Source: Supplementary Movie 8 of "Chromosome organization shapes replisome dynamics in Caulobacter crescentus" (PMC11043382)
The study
The authors use time-lapse microscopy of live Caulobacter crescentus, a bacterium that replicates its single circular chromosome once per cell cycle, to follow the replisomes (the DNA-copying machines, one per chromosome arm) in normal cells and in cells with altered chromosomes.

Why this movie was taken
It shows the rsaA+ strain (CB15N background), which keeps its native copy of rsaA, a very highly transcribed gene encoding the S-layer protein, and carries a second copy inserted at the xylose promoter site on the right chromosome arm. The cells express DnaN, the replisome β-clamp, fused to sfGFP from its native locus. Single panel: phase contrast (grey, cells dark) overlaid with DnaN-sfGFP fluorescence in a false-colour scale that appears to run from dark purple (weak) to yellow-white (strong). Cells grow on an M2G agarose pad at 28 °C. One frame every 2 min, printed clock 00:00 to 03:18 h:min. Scale bar 10 µm.

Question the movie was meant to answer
How is the DnaN signal distributed inside cells carrying the extra rsaA copy, and does it change as they grow and divide?

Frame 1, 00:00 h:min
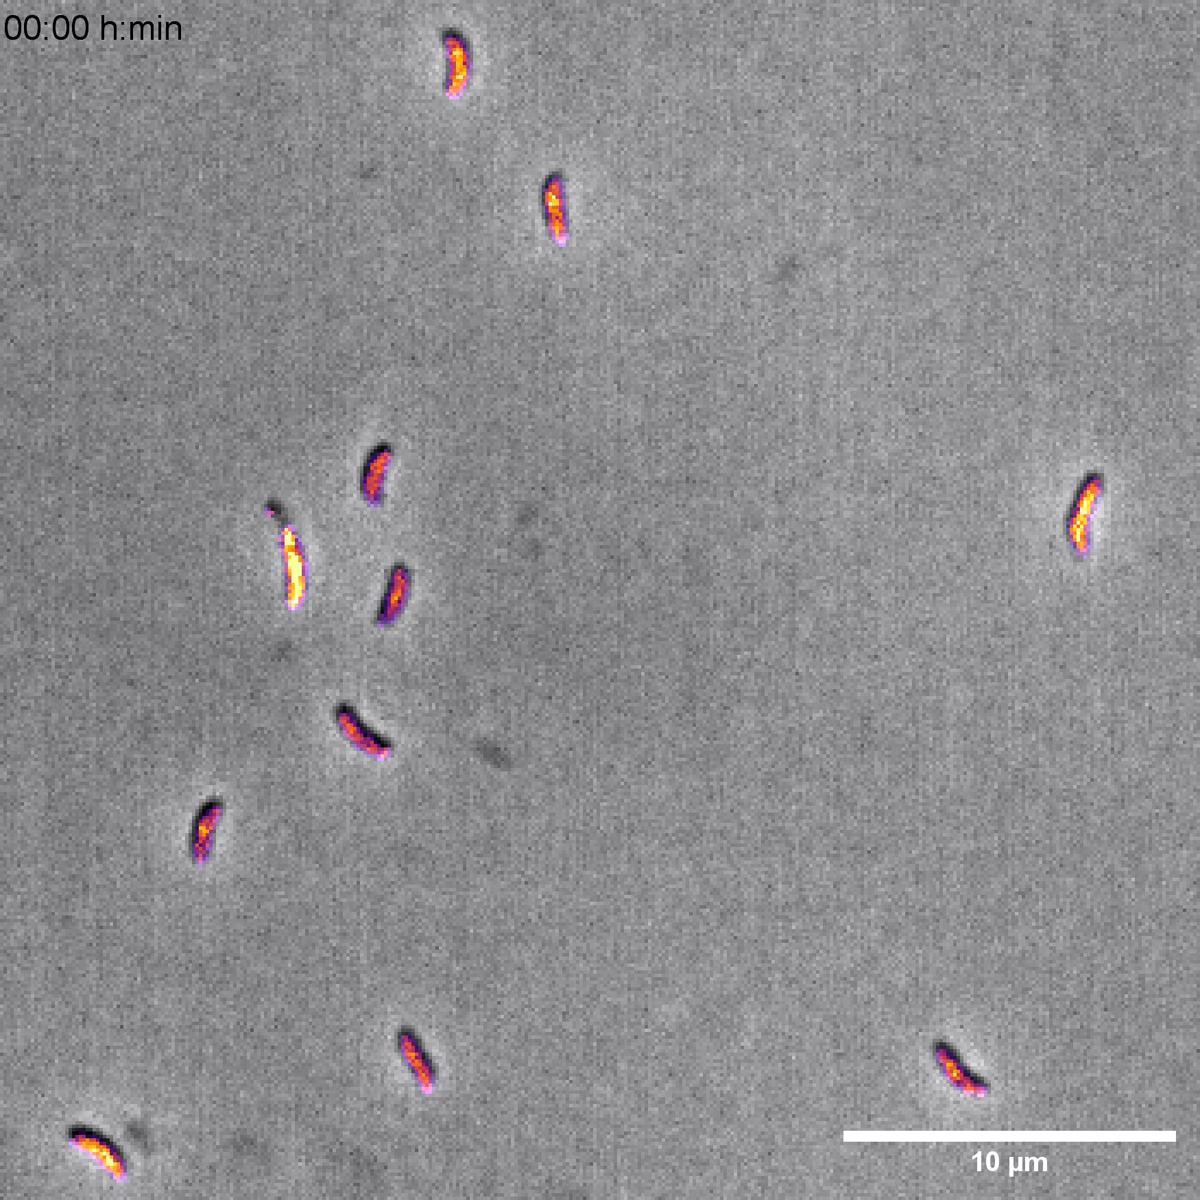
Each Caulobacter cell carries one circular chromosome, copied from a single origin by two replisomes, one per arm, that converge on the terminus. DnaN is the sliding clamp that tethers polymerase to DNA. While it is free it diffuses through the cytoplasm; once loaded at forks, many copies gather at each replisome and should appear as a focus. In earlier work, newborn swarmer cells hold replication off, with CtrA blocking the origin, until they become stalked cells. Replication then starts near the stalked pole, and the replisome focus moves toward midcell (PMC8034640), often so compact that the two machines look like one spot. Here the extra rsaA copy should put a second stretch of very heavy transcription on the right arm. The experiment can therefore ask whether dense RNA polymerase traffic holds back that arm's replisome and splits the DnaN signal.

The eleven cells now look pre-replicative. They are short, curved and unconstricted, about 2 to 2.7 µm long, and DnaN-sfGFP fills most of each body in a grainy way without a clear focus, as expected of unloaded clamp. Such uniformity suggests a synchronized swarmer population, though flagella cannot be resolved to confirm it. One cell stands apart: it holds the most DnaN, and one end continues as a thin, stalk-like process about half a micrometre long that ends in a small dark body. It may be an older or damaged cell rather than a swarmer, and its near-saturated display could hide a focus.

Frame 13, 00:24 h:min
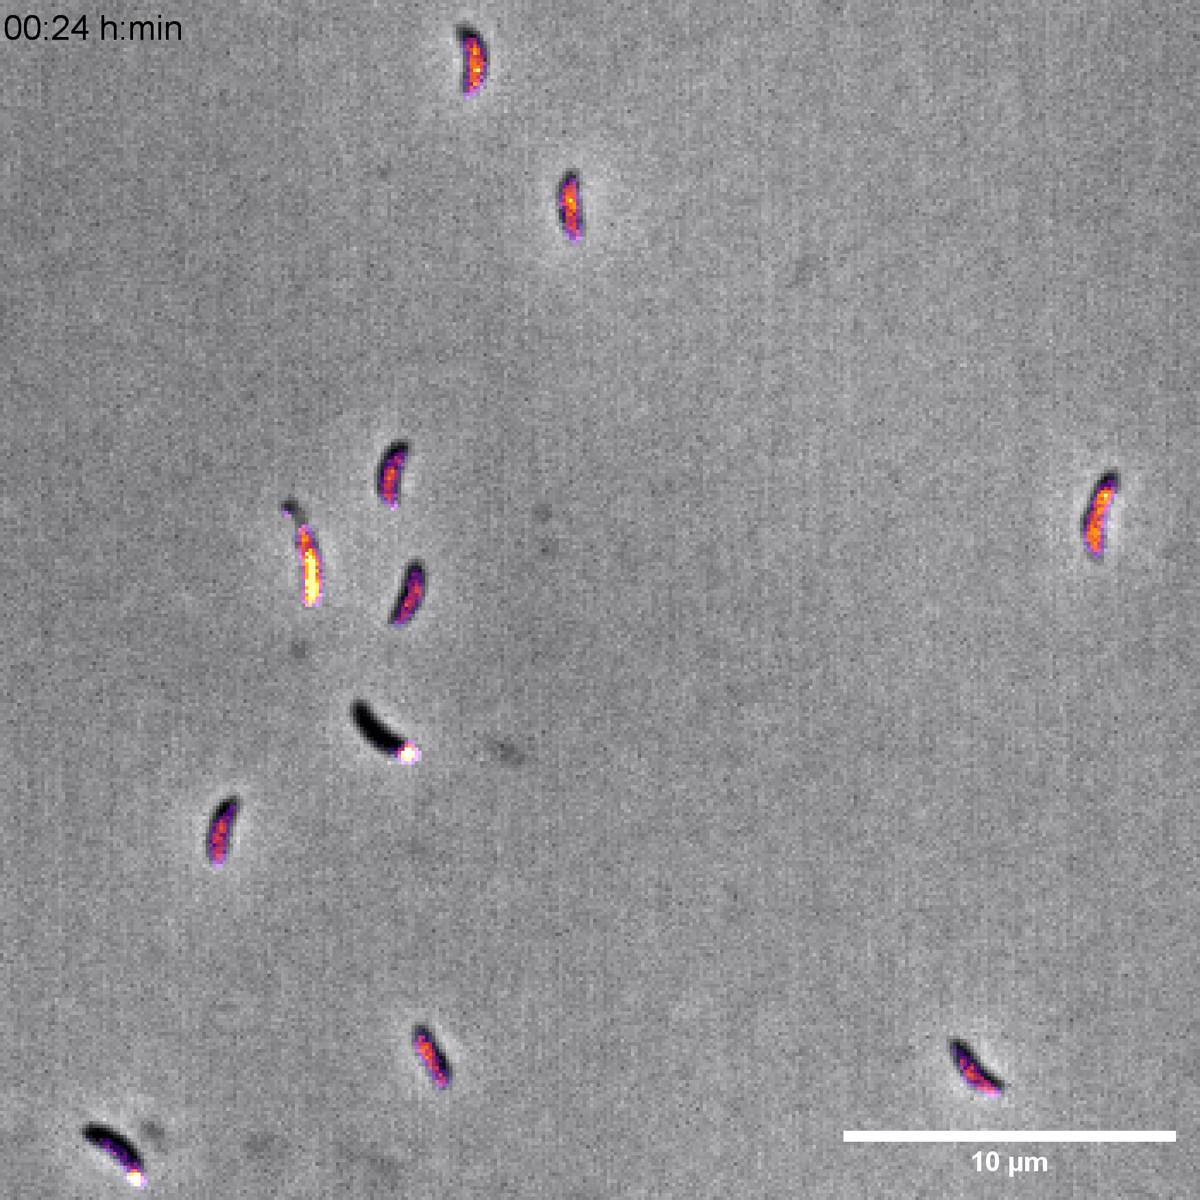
Two of the eleven cells have now assembled replisomes and begun the swarmer-to-stalked transition in replication. In each, DnaN has gathered into one intense focus at a single pole: in one, the rest of the body has nearly lost its signal, while the other keeps some haze beside the focus. Both cells still held diffuse clamp at 00:20, so the switch took under about 4 min. Such speed, with body signal falling as the focus appears, fits the existing clamp pool being loaded onto DNA rather than new synthesis. The pole is probably where the origin sits, freed as CtrA is cleared.

A single spot means the two arms' replisomes are still too close to resolve. Forks this young have probably not reached either rsaA copy, so the focus says nothing yet about transcription conflicts. The other nine cells remain diffuse and slightly dimmer, perhaps from photobleaching, showing that initiation times vary even in this apparently synchronized group.

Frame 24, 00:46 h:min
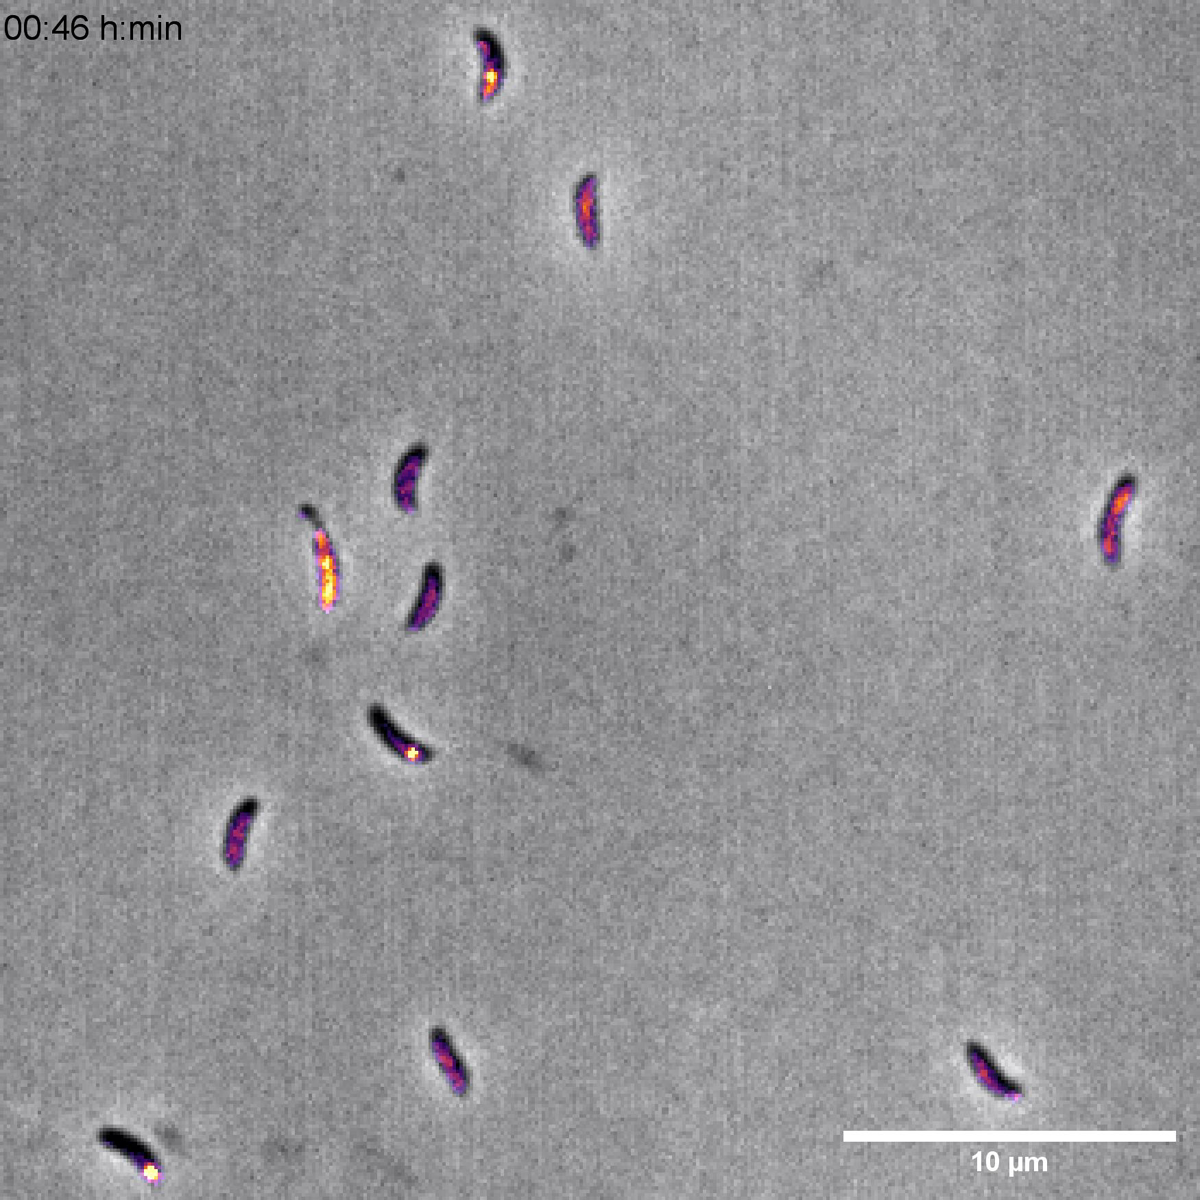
A third cell has entered S phase, and the replisomes in all three replicating cells are leaving the pole where they assembled. In the newest cell, clamp that filled the body at 00:24 began gathering at one pole by 00:26 and was an intense polar focus by 00:28. That first loading did not hold steadily: around 00:36–00:40 the focus weakened and clamp spread back through the body, before most of it gathered again from 00:42. Clamp loading at new forks may therefore be unstable at first, or the forks may have stalled and restarted. By 00:46 its main DnaN focus lies roughly 0.7 µm inside the pole. The two earlier foci have also moved inward, by only about 0.2–0.3 µm. Such slow drift fits a replisome carried with its DNA as duplicated origin regions separate and more chromosome is copied.

In the newest cell, weaker DnaN signal still lies between the focus and the pole and at the opposite end. Both earlier foci stretched briefly, then became compact again. These may be brief fork separation, unloaded clamp or clamp left on copied DNA; none shows lasting separation of the two arms' replisomes. Eight cells keep diffuse clamp, gradually dimming, so initiation remains uneven.

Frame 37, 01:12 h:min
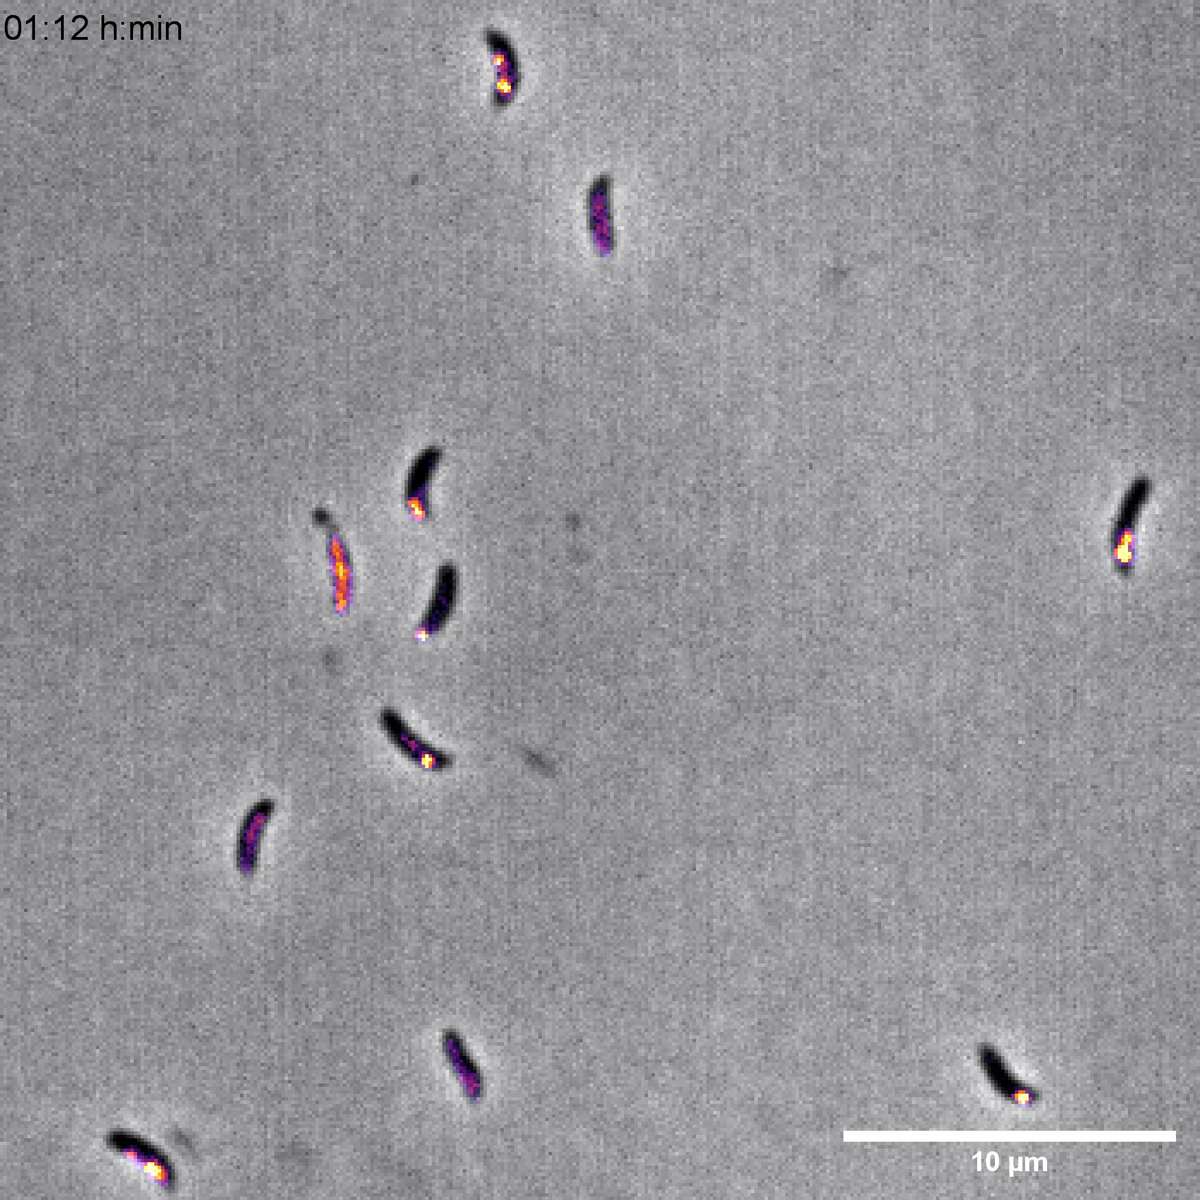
Four more cells have begun replication, and in three replicating cells the DnaN signal has now divided, the first hint that the two arms' replisomes are moving apart. Clamp gathered at one pole by 00:48 in one newly initiating cell, by 00:52–00:54 in two others and at 01:12 in a fourth, leaving the rest of each body nearly dark. Seven cells are now replicating, while four keep diffuse clamp.

In the cell that started by 00:28, DnaN divided for one frame at 01:02, fused, then split again from 01:06 and has stayed as two foci about 0.7–0.8 µm apart. An earlier starter has a strong focus with a partner about 0.7 µm away that comes and goes; the other early one shows only faint, shifting spots beyond its main focus. A cell that began only at 00:52 has also divided, on and off since 01:06, into two foci about 0.5 µm apart.

In the older cells, after 40 min or so, forks could plausibly have reached rsaA, so a delayed right-arm replisome would fit. The young cell weakens that reading, because forks less than 20 min old have probably not travelled far along the arms, yet they already separate. DnaN does not identify the arm, and clamps left on copied DNA could also form a second spot.

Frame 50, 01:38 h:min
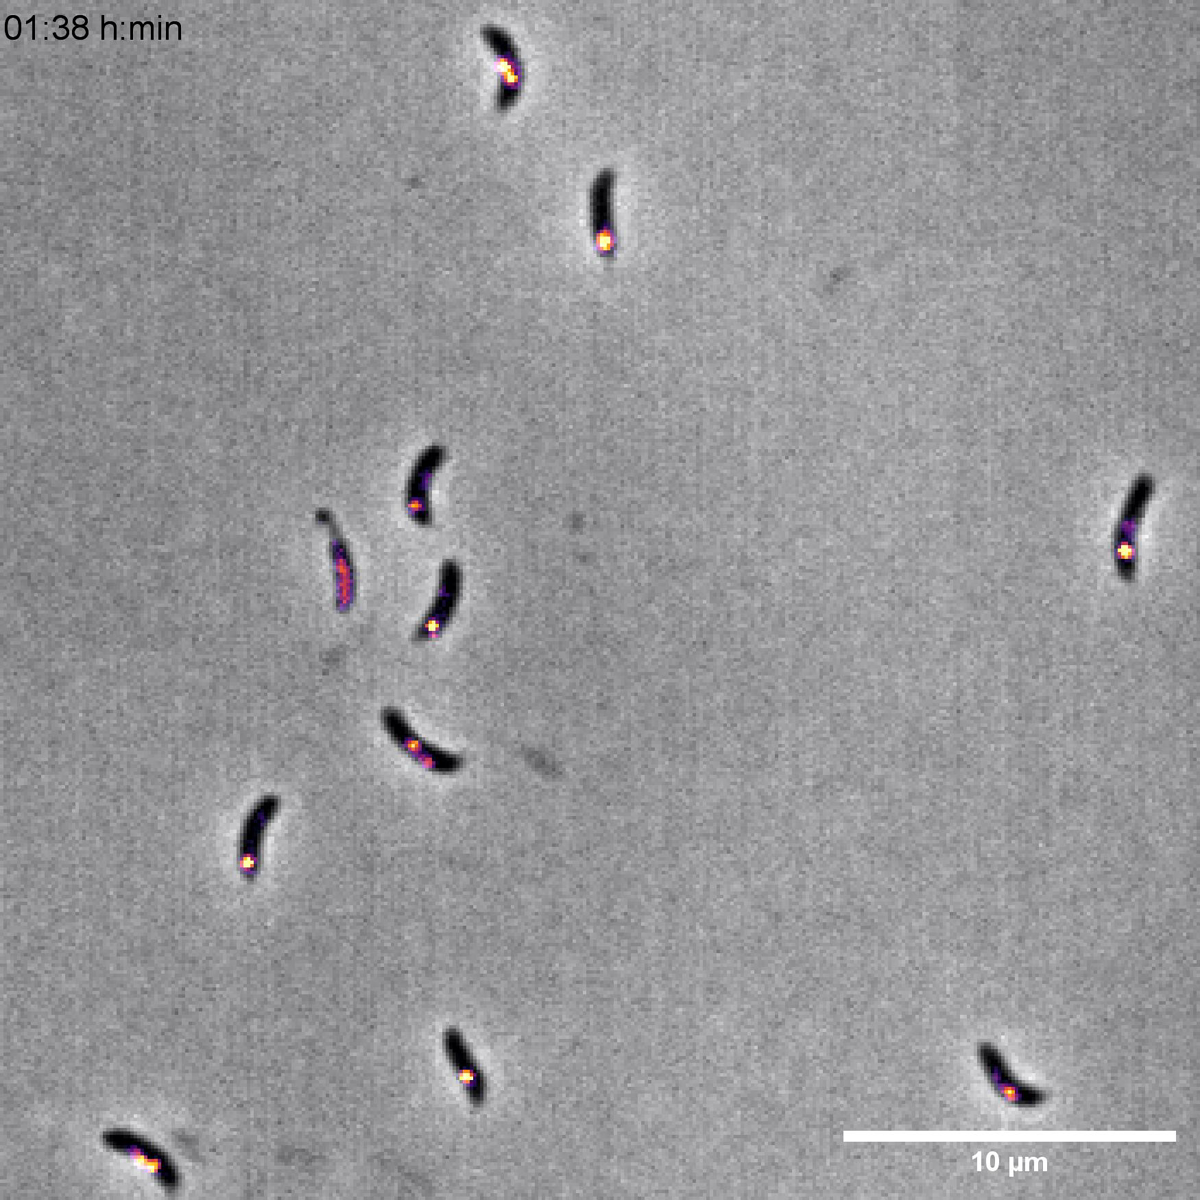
Replication has now begun in all but one cell, while divided DnaN signals repeatedly close and reopen. Of the four diffuse cells, two assembled a focus by 01:18 and a third between 01:36 and 01:38. In one of the 01:18 starters the first focus lay at midcell, then sat about 0.7 µm nearer one pole two minutes later and at that pole by 01:24; the 01:38 focus is also near midcell. In these late starters the origin may not be held at the pole when clamp first loads. The brightest cell remains diffuse though dimmer, so display saturation was not hiding a focus; it may be arrested.

The clearest pair at 01:12 merged by about 01:20 and stayed mostly one focus until 01:34, then reopened to about 0.5 µm. The other older pair is now similarly close near midcell, and the third early starter has held two foci about 0.6–0.7 µm apart since 01:36. Replisomes may separate only temporarily, perhaps with a slowed one catching up, or DNA motion may change their spacing. Splitting is therefore dynamic, and its link to rsaA remains unproven.

The cell that started at 01:12 has an unsteady focus: it dimmed at 01:20 and again at 01:24, with some clamp spreading through the body, but reformed in between and held from 01:26–01:30. This could be fork collapse and restart, unstable loading or brief defocus.

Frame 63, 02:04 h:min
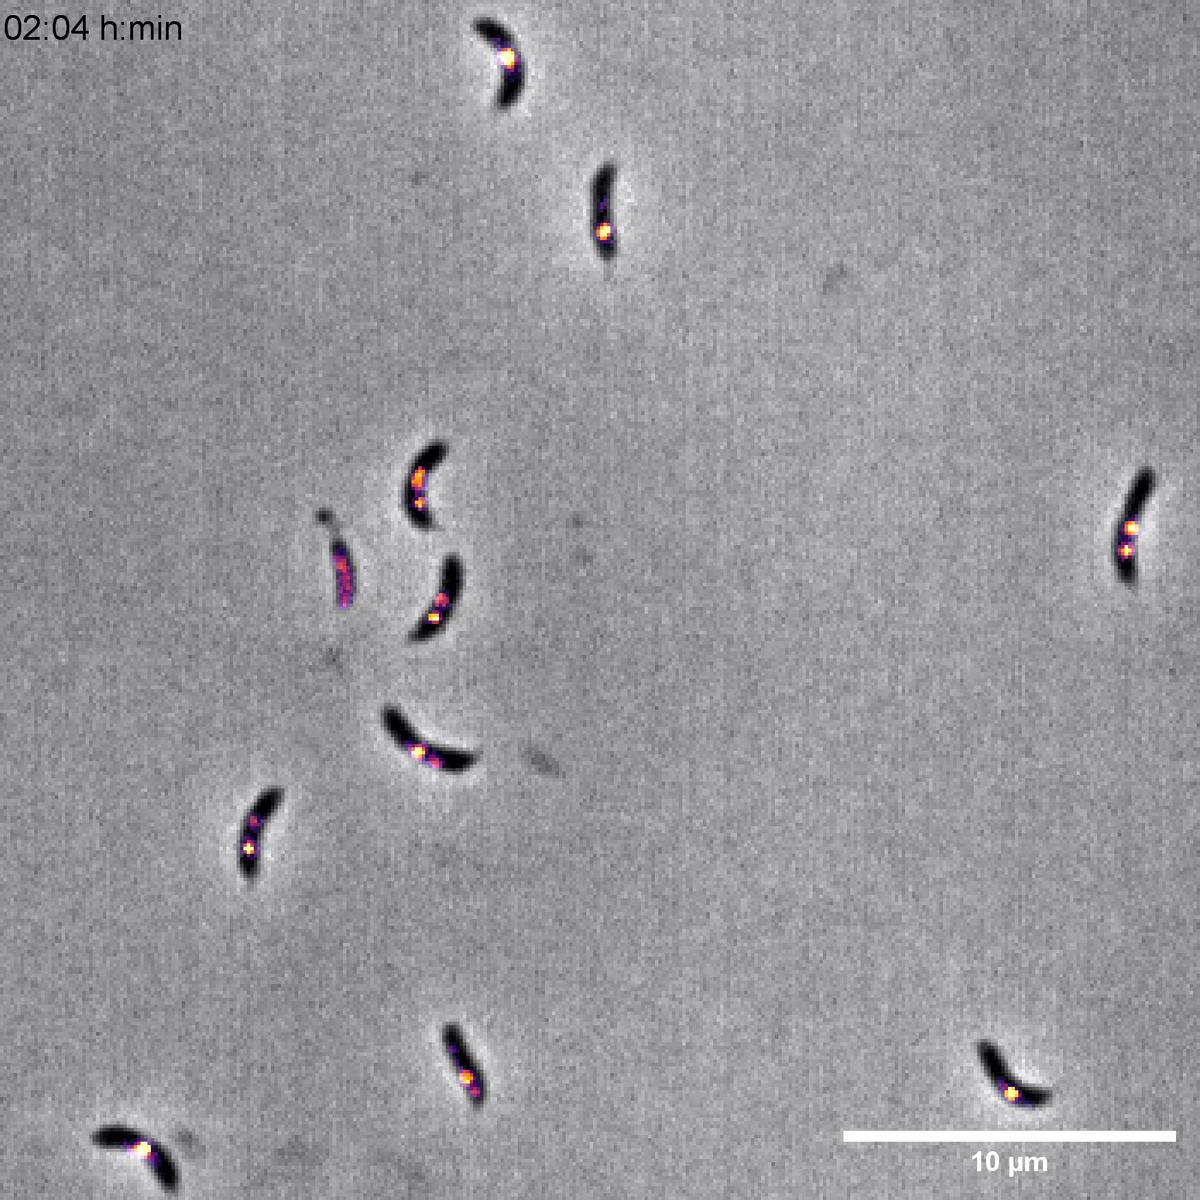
DnaN is now split in both early and later starters, while the two oldest pairs have settled into single compact foci near midcell. Those two pairs did not simply close: each kept reopening to about 0.4–0.6 µm until about 02:00. The third early starter has held two foci about 0.5–0.7 µm apart through most of the last 25 min. Two later starters show pairs about 0.7–0.9 µm apart, one steadily since about 01:52, the other on and off since about 01:40. Others show a strong focus with a weaker partner that comes and goes. That sequence fits replisomes separating mid-replication and rejoining as the arms converge on the terminus, with a right-arm fork slowed at rsaA as one possible cause. Clamp left on copied DNA could still explain the weak partners.

Clamp loading again faltered in two late starters. The most recent one lost its compact focus by 01:44, held weak, shifting patches until about 01:56, then reassembled a focus by 01:58–02:00. Another, replicating since 01:18, scattered its clamp into several weak spots at 01:46–01:48 and regathered it by 01:50. The cells' sharp outlines argue against defocus and favour unstable loading or fork collapse with restart. The midcell foci have not dispersed, so no cell has clearly finished replicating, and none is visibly constricted. The brightest cell remains diffuse and has not grown, consistent with arrest.

